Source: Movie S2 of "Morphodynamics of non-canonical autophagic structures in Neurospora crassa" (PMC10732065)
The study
The authors deprive Neurospora hyphae of carbon and use light microscopy, electron microscopy and electron tomography to describe the vacuoles and autophagy-related structures in the cells.

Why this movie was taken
It accompanies the part on what vacuoles contain when one digestive gene is missing. The strain lacks ATG15 (atg15Δ), whose yeast counterpart is a lipase inside the vacuole that helps break down autophagic bodies, lipids and organelles. It also expresses the autophagy marker Atg8 tagged with eGFP (green). Living, unfixed hyphae are shown in a single panel, eGFP fluorescence only; a companion movie shows DIC and eGFP. According to the related figure, the mycelium was starved of carbon for 2 h; the untagged strain shows negligible autofluorescence. The frame interval and total duration are not stated, and no clock is printed. Scale bar 5 µm (printed in the first frame).

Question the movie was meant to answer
Without ATG15, where is the eGFP-Atg8 signal in the hyphae, what form does it take, and does it change position over time?

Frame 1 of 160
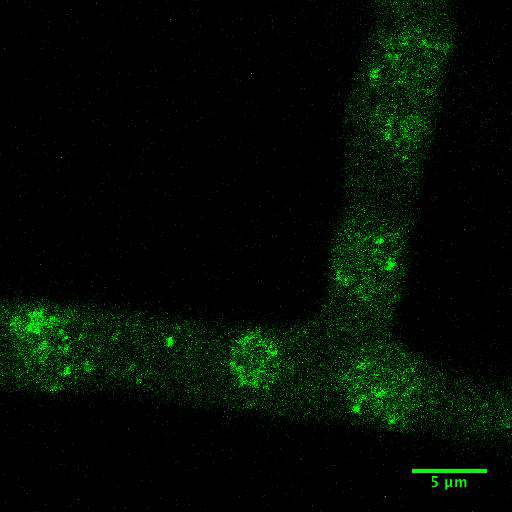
This branched Neurospora hypha, about 5 to 6 µm wide, has been without carbon for 2 h, a condition that drives it to recycle its own cytoplasm. In fungi generally, Atg8 is joined to the lipid phosphatidylethanolamine on a growing phagophore, which closes around cargo as an autophagosome. The outer membrane then fuses with the vacuole, releasing the inner vesicle as an autophagic body that still carries Atg8 inside. In yeast, bodies disintegrate almost at once in wild-type vacuoles but accumulate, averaging about 0.4 µm across, when Atg15 is missing (PMC9700044). The movie asks whether eGFP-Atg8 reveals such a pile-up here and whether the bodies move.

In this frame eGFP-Atg8 exists in two forms. A faint haze fills both main hypha and branch, probably unlipidated Atg8 in the cytosol. Brighter submicron puncta are mostly gathered into patches, the clearest being a round compartment just under 4 µm across near the branch point, packed with grainy signal. In the companion transmitted-light movie of the same hypha, smooth round vacuoles lie where this patch and those at the junction and in the branch lie, so these are very probably vacuoles loaded with autophagic bodies. The patch farther along the main hypha has no such clear outline and may be different. Isolated puncta between patches could be phagophores or autophagosomes in the cytoplasm. Movement cannot be judged yet.

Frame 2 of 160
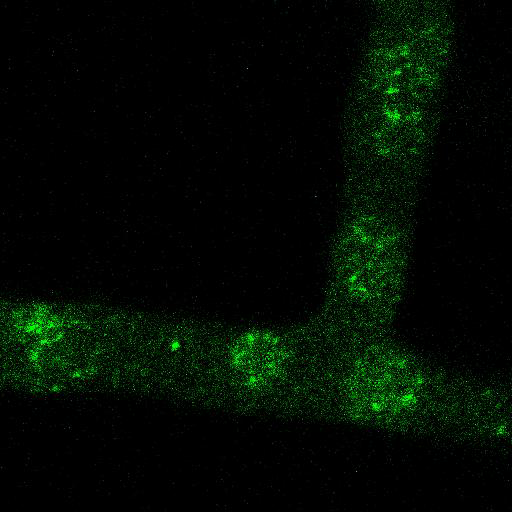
The eGFP-Atg8 bodies change position inside their compartments while the compartments stay put. The round compartment near the branch point keeps its place and approximate outline, but the grainy signal within it is rearranged. The bright puncta in the junction patch and in both branch patches also occupy new positions, so many that I cannot match them one to one between frames. Such reshuffling within a stable boundary fits loose autophagic bodies jostling by Brownian motion in a fluid vacuole lumen, and it strengthens the vacuole reading of the patches. It argues against Atg8 fixed on the vacuole membrane.

The isolated punctum between the round compartment and the far patch looks different: it shifts only about 0.5 µm and remains alone, perhaps a phagophore or autophagosome held back by crowded cytoplasm. Some changes could be bodies crossing the focal plane, and the unknown frame interval rules out a speed. Two frames show no directed transport.

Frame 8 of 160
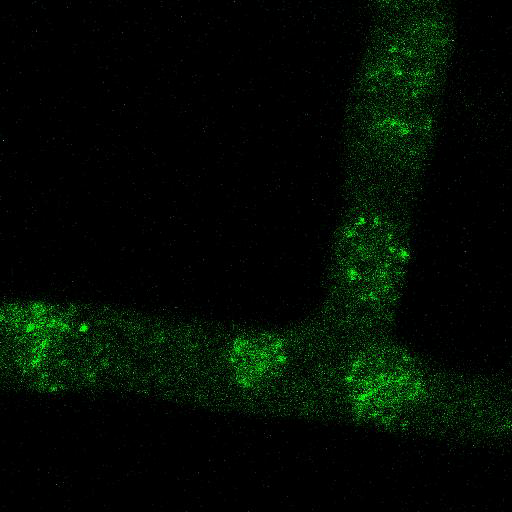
The bodies inside each compartment keep mixing, and none visibly escapes. In the round compartment, at the junction and in the lower branch, eGFP-Atg8 puncta take up new positions from one frame to the next without settling at the rim or drifting one way. The junction patch briefly shows a clear round edge about 5 µm across, so it too is probably a vacuole loaded with autophagic bodies. The patch farther along the main hypha keeps its bright clump more consistently, perhaps because its bodies are more crowded or stuck together.

In the cytoplasm, the lone punctum stays near its place for several frames, then dims and is no longer visible. It probably left the focal plane, though Atg8 release or dispersal is possible. The bright punctum now beside the far patch is a different one, since both were present together earlier, so this is not transport or delivery to a vacuole. Overall brightness has no clear trend, so these frames show motion but cannot test breakdown.

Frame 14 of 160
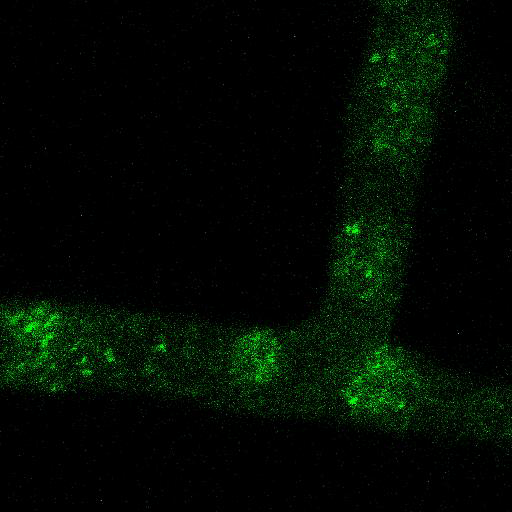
The autophagic bodies keep tumbling inside their compartments, which hold their places along the hypha; nothing shows net transport or clearance. In the lower branch, bright eGFP-Atg8 puncta drop from about six to one or two, return to three, then fall again, while the compartment stays filled with a haze brighter than the cytoplasm toward the junction. Such reversals fit bodies drifting through the thin focal plane better than digestion. The luminal haze is probably blur from out-of-focus or fast-moving bodies, although some eGFP freed from digested Atg8 could contribute.

A lone cytoplasmic punctum is visible again between the far patch and the round compartment, and stays within about half a micron across several frames, dimming once. This supports the earlier guess that it left focus rather than dispersed, if it is the same one. Its slower motion suggests tethering or crowding. More puncta appear beside the far patch, but without a visible boundary they could be cytoplasmic structures or bodies in a sparsely filled vacuole.

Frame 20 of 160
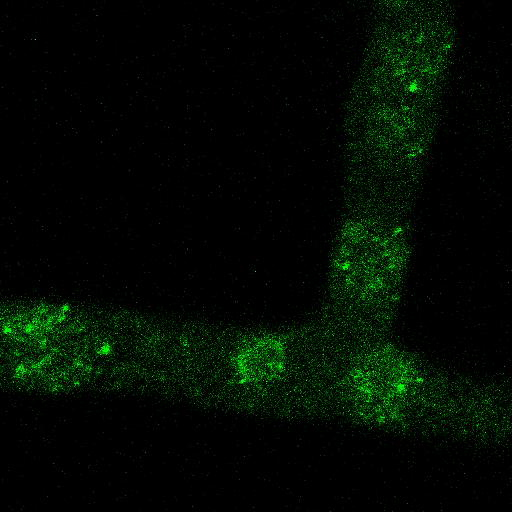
The vacuole-like compartments keep their autophagic bodies, which go on mixing without directed movement or visible loss. In the lower branch, eGFP-Atg8 puncta recover from about two to several and regroup in almost every frame, which supports focal-plane drift over digestion as the cause of the earlier dip. That compartment now fills nearly the whole hyphal width, and a persistently dimmer stretch separates it from the upper branch patch. The companion transmitted-light movie shows two adjoining round vacuoles at that upper patch, so the branch holds at least three.

In the round compartment the bodies now lie mostly toward the edge, leaving a dimmer centre. They were spread through the interior shortly before, so this is probably a passing arrangement rather than Atg8 recruitment to the vacuole membrane.

The bright punctum beside the far patch stays within roughly 1 µm throughout. Such slow movement makes a cytoplasmic phagophore or autophagosome more likely than a free body in a vacuole. The lone punctum nearer the round compartment is less confined: it drifts about 1.5 µm across the hypha and toward the far patch, then is no longer visible. Neither is seen entering a vacuole.

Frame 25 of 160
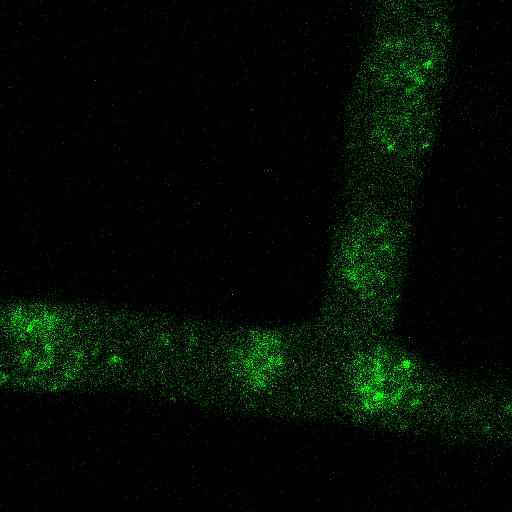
Vacuole contents keep mixing, and the round compartment confirms that its edge-weighted pattern was temporary: eGFP-Atg8 returns to the centre within a frame or two and now fills it as a blurred cluster. Atg8 is therefore not building up on that vacuole's membrane. The junction compartment goes from distinct puncta to finer grain and back to several bright clumps, while the lower branch vacuole shows a few bright bodies, loses them, regains some near its far end, then dims again. Opposite changes in neighbouring vacuoles fit independent drift through focus better than cell-wide digestion, and none of them empties.

Beside the far patch, two puncta are briefly visible where one was followed before, then one dimmer punctum remains. My earlier tracking may have joined different structures, so the case for a single confined cytoplasmic autophagosome is weaker. Two fainter puncta toward the round compartment move only slightly in the last frames, as if held in the cytoplasm.

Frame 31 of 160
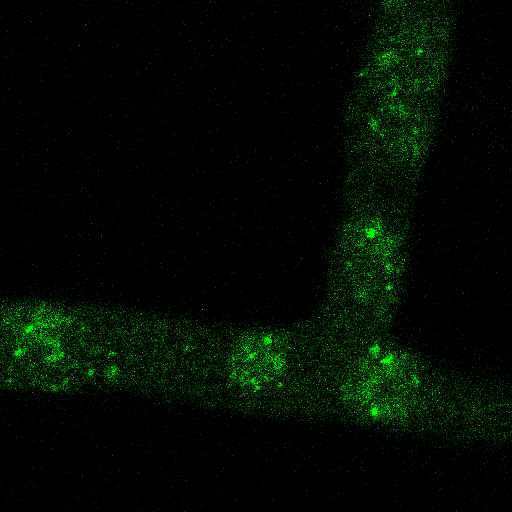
The junction vacuole now shows two kinds of behaviour. Through most of its interior, eGFP-Atg8 grains still reshuffle every frame, but one to three bright puncta stay along its branch-facing edge throughout, shifting only modestly. My earlier statement that no puncta settle at the rim therefore needs qualifying. They could be larger or clumped autophagic bodies held against the vacuole wall, or phagophores or autophagosomes just outside it; in yeast, phagophores assemble next to the vacuole. Without a membrane marker these cannot be separated, and no punctum is seen crossing into the lumen.

Elsewhere, bodies keep mixing. The round vacuole's blurred cluster resolves into separate puncta spread through its outline, and the lower branch vacuole loses its bright bodies and then shows several again. Their return again favours focal drift over digestion.

Beside the far patch, a punctum shifts about 1 µm toward the hyphal wall and then lingers, sometimes with a second, and two are present at the end. If it is the one followed earlier, it has now crossed nearly 2 µm of the hypha, which suggests slow wandering rather than tight local confinement, although identities remain uncertain.

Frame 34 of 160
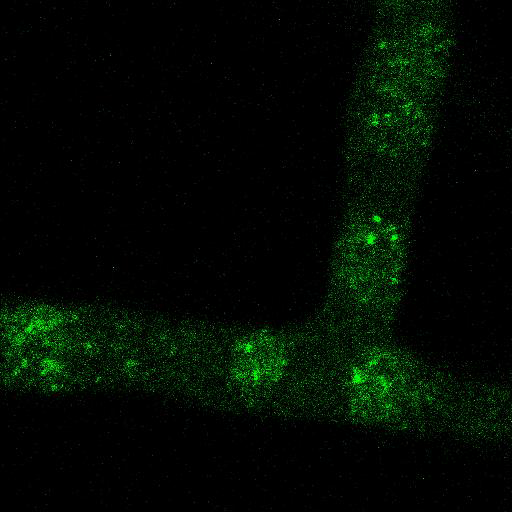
The junction vacuole now gives better evidence that its brightest Atg8 structures are loose in the lumen. The puncta along its branch-facing edge do not hold that position: the next frame shows one large bright focus near the centre, then several scattered puncta with the brightest near the opposite hyphal wall, then a cluster on the side facing the round vacuole. I cannot match them individually, but this weakens my suggestion of phagophores held outside the vacuole. The large focus could be a big autophagic body or several briefly overlapping; its loss is too quick and reversible to show digestion.

In the lower branch vacuole, one to three bright puncta remain near the end away from the junction, perhaps slower clumps or cytoplasmic structures against the vacuole. The round vacuole's grains keep rearranging within its outline.

Beside the far patch, two puncta give way to one bright punctum for two frames, then a dim one, all within about 1 µm. Fusion or loss of focus would look alike, and no vacuolar entry is seen.

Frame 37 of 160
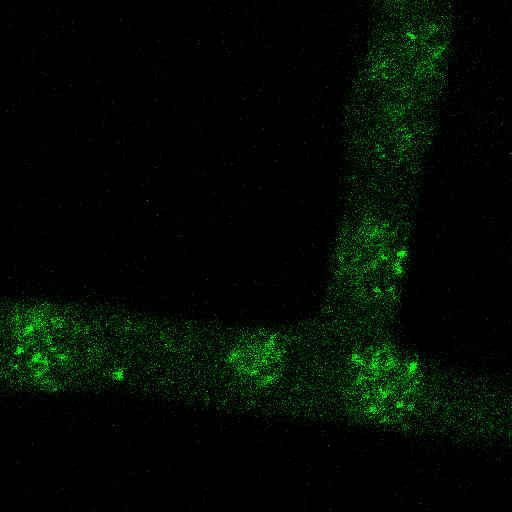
The lower branch vacuole now behaves like the junction vacuole: its brightest eGFP-Atg8 bodies are not held at the end away from the junction. Several appear along its length, then mainly one at that far end, then a pair beside the hyphal wall with smaller ones nearer the junction. This weakens my suggestion of cytoplasmic structures held there and favours loose autophagic bodies. In the junction vacuole, the bright cluster facing the round vacuole gives way to scattered puncta and coarse grains filling the lumen. The round vacuole goes from puncta to a blurred cluster and back to separate clumps. None empties.

Beside the far patch, what is probably a single punctum first steps about 1 µm away from that patch while dim, then sharpens and moves about 1.6 µm back toward it in two steps. It ends only about 1 µm from where it began, so it is probably an autophagosome or phagophore wandering in the cytoplasm rather than travelling to a vacuole. It is still roughly 3 µm short of the patch, so no delivery is seen.

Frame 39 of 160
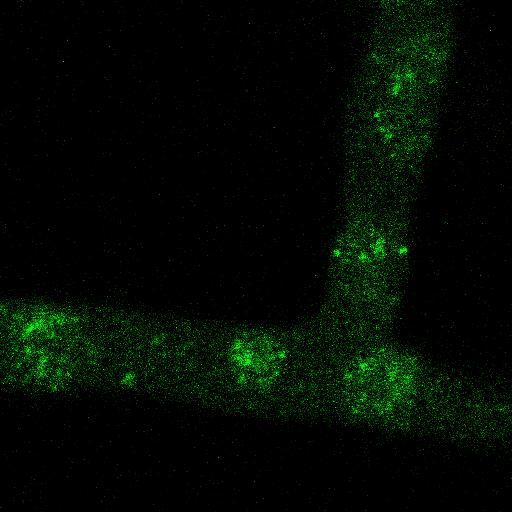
The lone punctum beside the far patch turns back again, which fits the wandering of a cytoplasmic structure. After its two steps toward the patch, a punctum of similar size appears about 0.8 µm back toward the round vacuole and then stays within roughly half a micron, becoming dimmer. If it is the same autophagosome or phagophore, it shows no sustained transport, and delivery to a vacuole is still not seen.

In the vacuoles, the autophagic bodies keep mixing. The pair along one wall of the lower branch vacuole gives way to several eGFP-Atg8 bodies strung across the hypha, two of them at opposite walls, which fits a lumen spanning nearly the full width. The junction vacuole keeps one bright punctum at its branch-side edge for a frame, then shows only finer grains. In the upper branch, a short bright streak is replaced by separate puncta; it was perhaps a body smeared by movement during the scan. No vacuole empties.

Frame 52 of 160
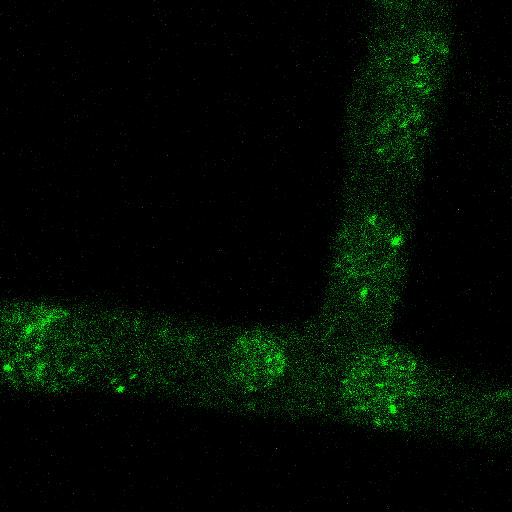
The vacuoles still hold their autophagic bodies, and a shared dip in brightness shows again that losing bright puncta does not mean digestion. For a frame midway through the interval, the junction vacuole and those in the branch together lose nearly all their bright eGFP-Atg8 foci, while the round vacuole keeps its own. Foci return at once, and the interval ends with three widely spaced bodies in the lower branch vacuole. Neighbouring vacuoles otherwise brighten and dim independently, so chance drift of bodies through the focal plane explains this well. The round vacuole's bodies gather briefly at one edge, then disperse into fine grains filling its outline.

The far patch differs in kind. An elongated clump on its branch side keeps its place from frame to frame, as it has since the start, whereas patterns in the vacuoles are new each time. Its Atg8 is therefore not free in a fluid lumen. It could be bodies packed or stuck together, a cluster of phagophores and autophagosomes in the cytoplasm, or Atg8 on a membrane edge.

Beside that patch, a punctum wanders within about 1.4 µm, ending near the hyphal wall with one or two dimmer neighbours. This fits a cytoplasmic structure, with no delivery seen.

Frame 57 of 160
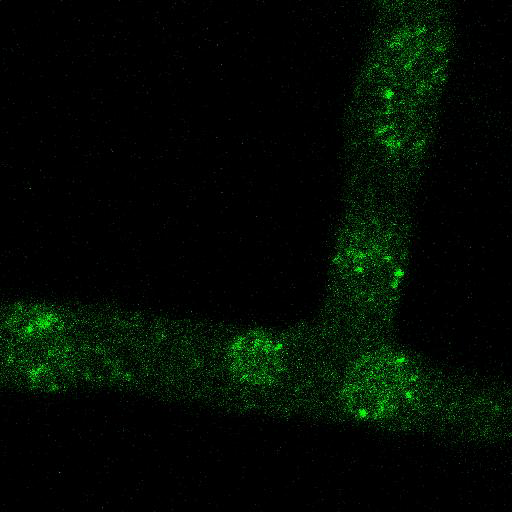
The autophagic bodies keep mixing inside vacuoles that stay put, and the lower branch vacuole again shows that its contents survive a dim spell. Its eGFP-Atg8 bodies go from three to several, nearly vanish for one frame, then reappear as three across the hypha and finally as a close pair by one wall with smaller ones opposite. The junction and round vacuoles keep bright foci during that loss, so a whole-field focus change is unlikely; bodies probably drift through the focal plane independently in each vacuole.

In the far patch, the elongated clump stays on the same side but breaks into separate spots, lengthens again and ends compact. A changing shape at a constant place fits loosely clustered bodies better than my alternative of Atg8 along a fixed membrane edge, though it does not exclude it.

The cytoplasmic punctum beside that patch dims near the hyphal wall, then disappears, leaving only faint grains at the end. Loss of focus or disassembly is possible; no vacuolar entry is seen.

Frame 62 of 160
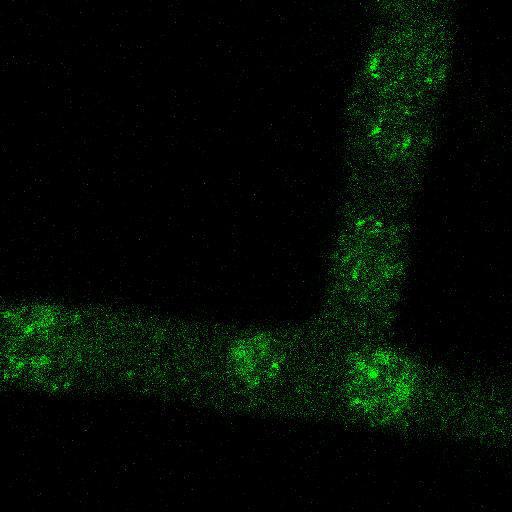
In the round vacuole, an eGFP-Atg8 focus stays for once along the junction-facing edge instead of being lost among the mixing bodies. It starts near the top of that edge, stretches into a short streak, then lies about 2 µm farther down and ends part of the way back. If it is one structure, it is probably an autophagic body or small clump moving along the inner face of the vacuole membrane. A phagophore outside the vacuole, or different bodies reaching the edge in turn, would look similar.

The other vacuoles keep mixing. The junction vacuole goes from a few bright foci to fine grain and back to one bright focus amid coarse grains, so its contents persist. The lower branch vacuole ends with a small pair at its far end. The far patch's upper clump holds its place again, consistent with bodies stuck together.

Beside that patch, a faint punctum is visible again, so focus loss probably explains at least part of the earlier disappearance, though it could be a different structure. No delivery is seen.

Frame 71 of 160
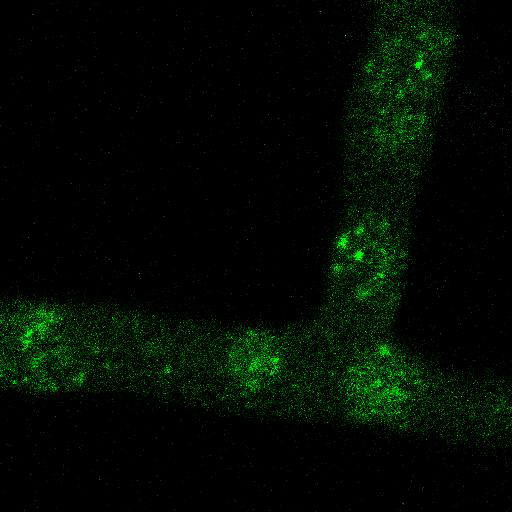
The lower branch vacuole twice loses nearly all its bright eGFP-Atg8 bodies to a diffuse haze, and both times they return, ending as several large foci toward one wall. The haze never drops to the level of the cytoplasm. Intact autophagic bodies moving in and out of focus explain this better than digestion, which would not reverse so quickly.

The focus on the round vacuole's junction-facing edge does not persist: grains spread around the outline, gather centrally, and a focus reaches that edge again only at the end. This weakens my reading of one body moving along the membrane and favours different bodies arriving in turn. The junction vacuole shows a large clump on the side facing the round vacuole, then smaller foci there and a central streak, then mostly fine grain with one focus at its branch-facing edge.

In the cytoplasm, a punctum appears about midway between the far patch and round vacuole. It is seen again in some later frames, ending about 1.5 µm from where it first appeared, nearer the round vacuole. If it is one structure, it drifts slowly; it is still about 4 µm from that vacuole.

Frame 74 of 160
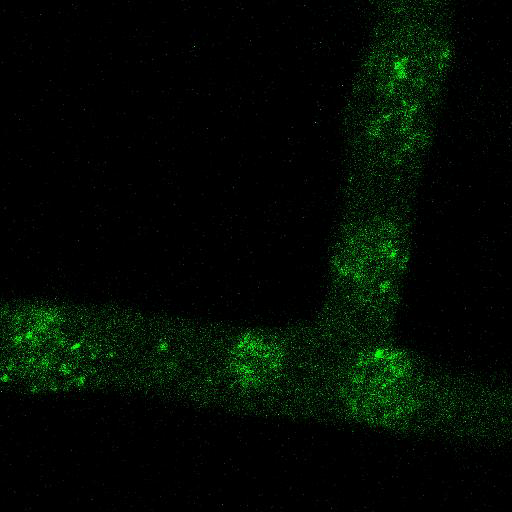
In the cytoplasm, at least two separate Atg8-positive structures lie between the far patch and the round vacuole. The punctum seen earlier stays within about 0.5 µm for three frames. A second then appears roughly 1.8 µm away across the hypha, with both visible together, and only the second remains at the end. This is a swap of visible structures, not movement or delivery, and displacements I described earlier could also have joined different structures.

The far patch's elongated clump lasts two more frames and then looks broken into separate puncta, but its core stays at the same place. Separate Atg8 structures held close together explain this better than an even coat on a fixed membrane edge. The junction vacuole's coarse clumps briefly lie mostly around its outline before giving way to finer grain with one branch-side focus, probably a passing arrangement. The round vacuole loses its junction-facing focus at once and its grains regroup elsewhere. The lower branch bodies dim, recover across the hypha, then dim again, with no lasting loss.

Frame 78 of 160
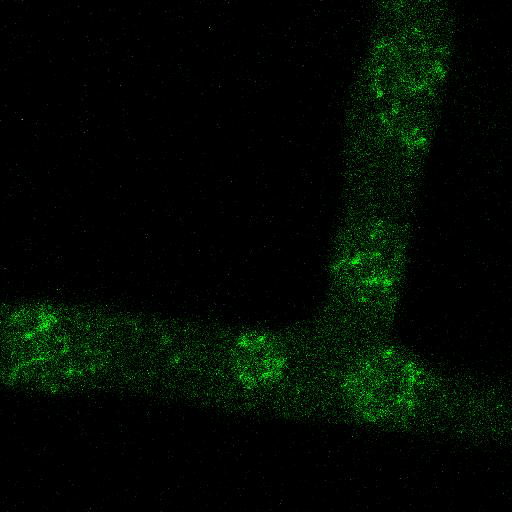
The autophagic bodies keep mixing inside stationary vacuoles, but the junction vacuole's branch-facing edge now looks like a place where bright eGFP-Atg8 foci recur. Its focus is lost for one frame, returns, becomes two foci along that side, then leaves one dimmer spot while others gather on the side away from the round vacuole. Bodies may linger there against the membrane, or a phagophore just outside may drift through focus, so my weakening of that second possibility was perhaps too strong.

The round vacuole's grains outline its rim, form clumps on opposite sides, then regroup again, consistent with a passing arrangement. The lower branch vacuole fades to haze, recovers two foci, then shows short streaks and clustered bodies. A curved streak about 3 µm long in the far patch appears only at the end, probably aligned or motion-smeared bodies.

In the cytoplasm, the punctum disappears, then two faint puncta are visible within about 1.3 µm of its place. Focus loss is likely, and no vacuolar entry is seen.

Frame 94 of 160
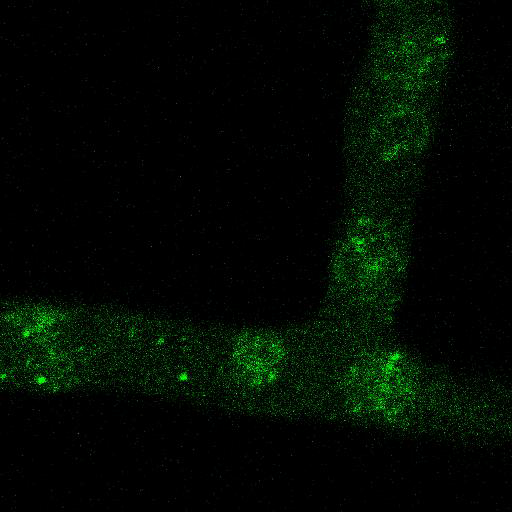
In the cytoplasm, a single Atg8-positive structure can now be followed better than before. The faint punctum between the far patch and the round vacuole brightens sharply and is found in nearly every frame, dimming once. It drifts about 2 to 2.5 µm, mostly across the hypha toward the wall opposite the branch, then turns partly back. Its steps of roughly 0.4 µm per frame add up like a random walk, so it is probably a phagophore or autophagosome wandering slowly through crowded cytoplasm. Brightening could mean added Atg8, but better focus would look the same. A fainter punctum lies beside it in several frames, and no delivery is seen.

In the lower branch vacuole, compact bright foci appear in the half facing the junction, but dim frames in between mean that these are probably different bodies. One reaches the junction end and then seems to move back toward the middle over a few frames before it is lost, as a large, slow autophagic body in the lumen would.

Smaller bodies keep mixing: the round vacuole goes from haze to discrete spots and back to fine grain, and the junction vacuole's bright foci regroup, with one again at its branch-facing edge. The far patch's curved streak breaks up at once, supporting chance alignment or smearing. No vacuole empties.

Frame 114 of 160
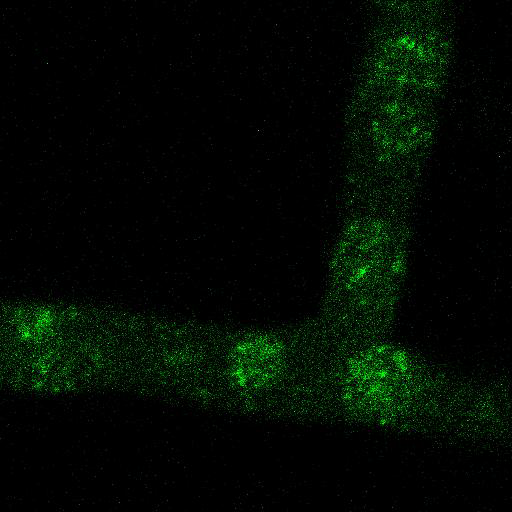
The best-followed cytoplasmic structure, the lone Atg8 punctum between the far patch and the round vacuole, wanders rather than travels. It stays bright while drifting about 1.5 µm toward the far patch, turns partly back, and is then no longer visible in the last two views. It was still several micrometres from the round vacuole when last seen, so loss of focus or disassembly is likelier than delivery.

Meanwhile a separate focus appears on the round vacuole's edge facing that punctum, brightens while both are visible, then is no longer distinct. Because it bulges slightly beyond the outline, it may be an autophagosome or phagophore beside the vacuole, though an autophagic body against the inner membrane would look similar. No fusion is resolved.

Inside the vacuoles, bodies keep mixing. The lower branch vacuole twice fades to haze and regains bright foci, while the junction vacuole alternates between large foci and finer grain and ends well filled. Even this late, the contents show no lasting loss, consistent with bodies persisting without ATG15.

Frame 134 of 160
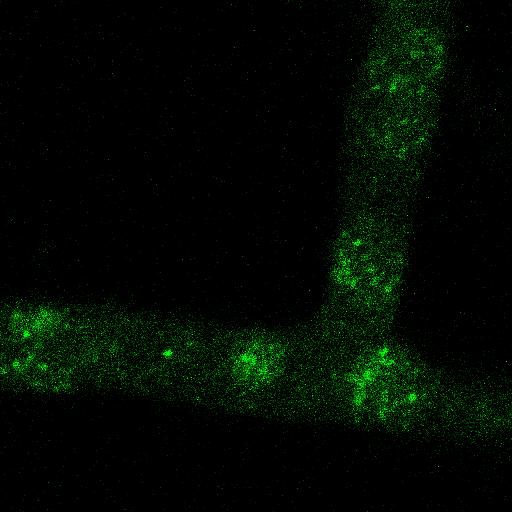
The lone Atg8 structure in the cytoplasm outlasts its earlier disappearance. A bright punctum is back between the far patch and the round vacuole and is seen in nearly every later frame, within about 1.4 µm, so I now favour focus loss over disassembly. It dims and brightens sharply again, and one or two fainter neighbours appear for a time, so its identity from frame to frame is not certain. Crowding or tethering probably slows this phagophore or autophagosome; no delivery is seen.

The vacuoles keep their autophagic bodies. In the junction vacuole, bright eGFP-Atg8 foci gather toward the edge away from the round vacuole in most of about ten frames, three of them lining it at one point. Their number and positions change each time, they fade into haze, and coarse clumps then fill the opposite side. Larger or clumped bodies lingering near that edge fit this better than a stable membrane site. The round vacuole's edge foci also come and go. In the lower branch, bodies crowd toward the far end, spread, dim, then return as many small foci, again without lasting loss.

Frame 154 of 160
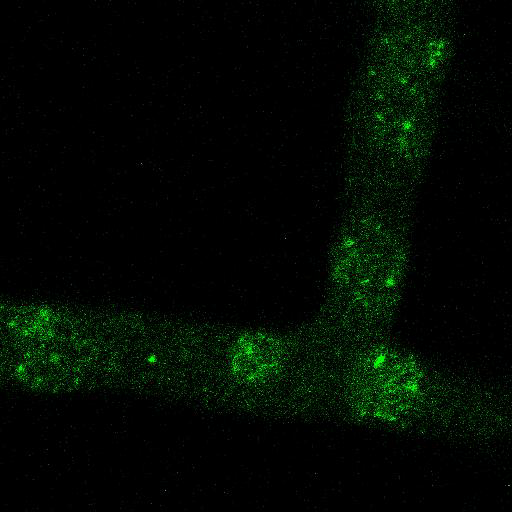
The lone cytoplasmic Atg8 structure keeps wandering: its punctum is visible in almost every frame, shifts about 1.6 µm toward the far patch, then stays within roughly 0.9 µm, stepping to and fro. It remains 4 to 5 µm from either neighbouring compartment, so this short run is not delivery. A second punctum appears beside the far patch at times, so separate structures still coexist there.

The junction vacuole's coarse clumps break into separate eGFP-Atg8 foci, then a grainy network filling its outline. An elongated focus ends near its branch-facing edge, where bright foci recur, though they could still be luminal bodies or a structure just outside.

The round vacuole's bodies gather at different edges, blur, then fill its outline again. The lower branch vacuole fades mostly to haze and recovers two bright foci. The far patch's branch-side clump holds its place while grains beside it rearrange, perhaps because its Atg8 structures adhere to one another. Mixing in the vacuoles continues without lasting loss.

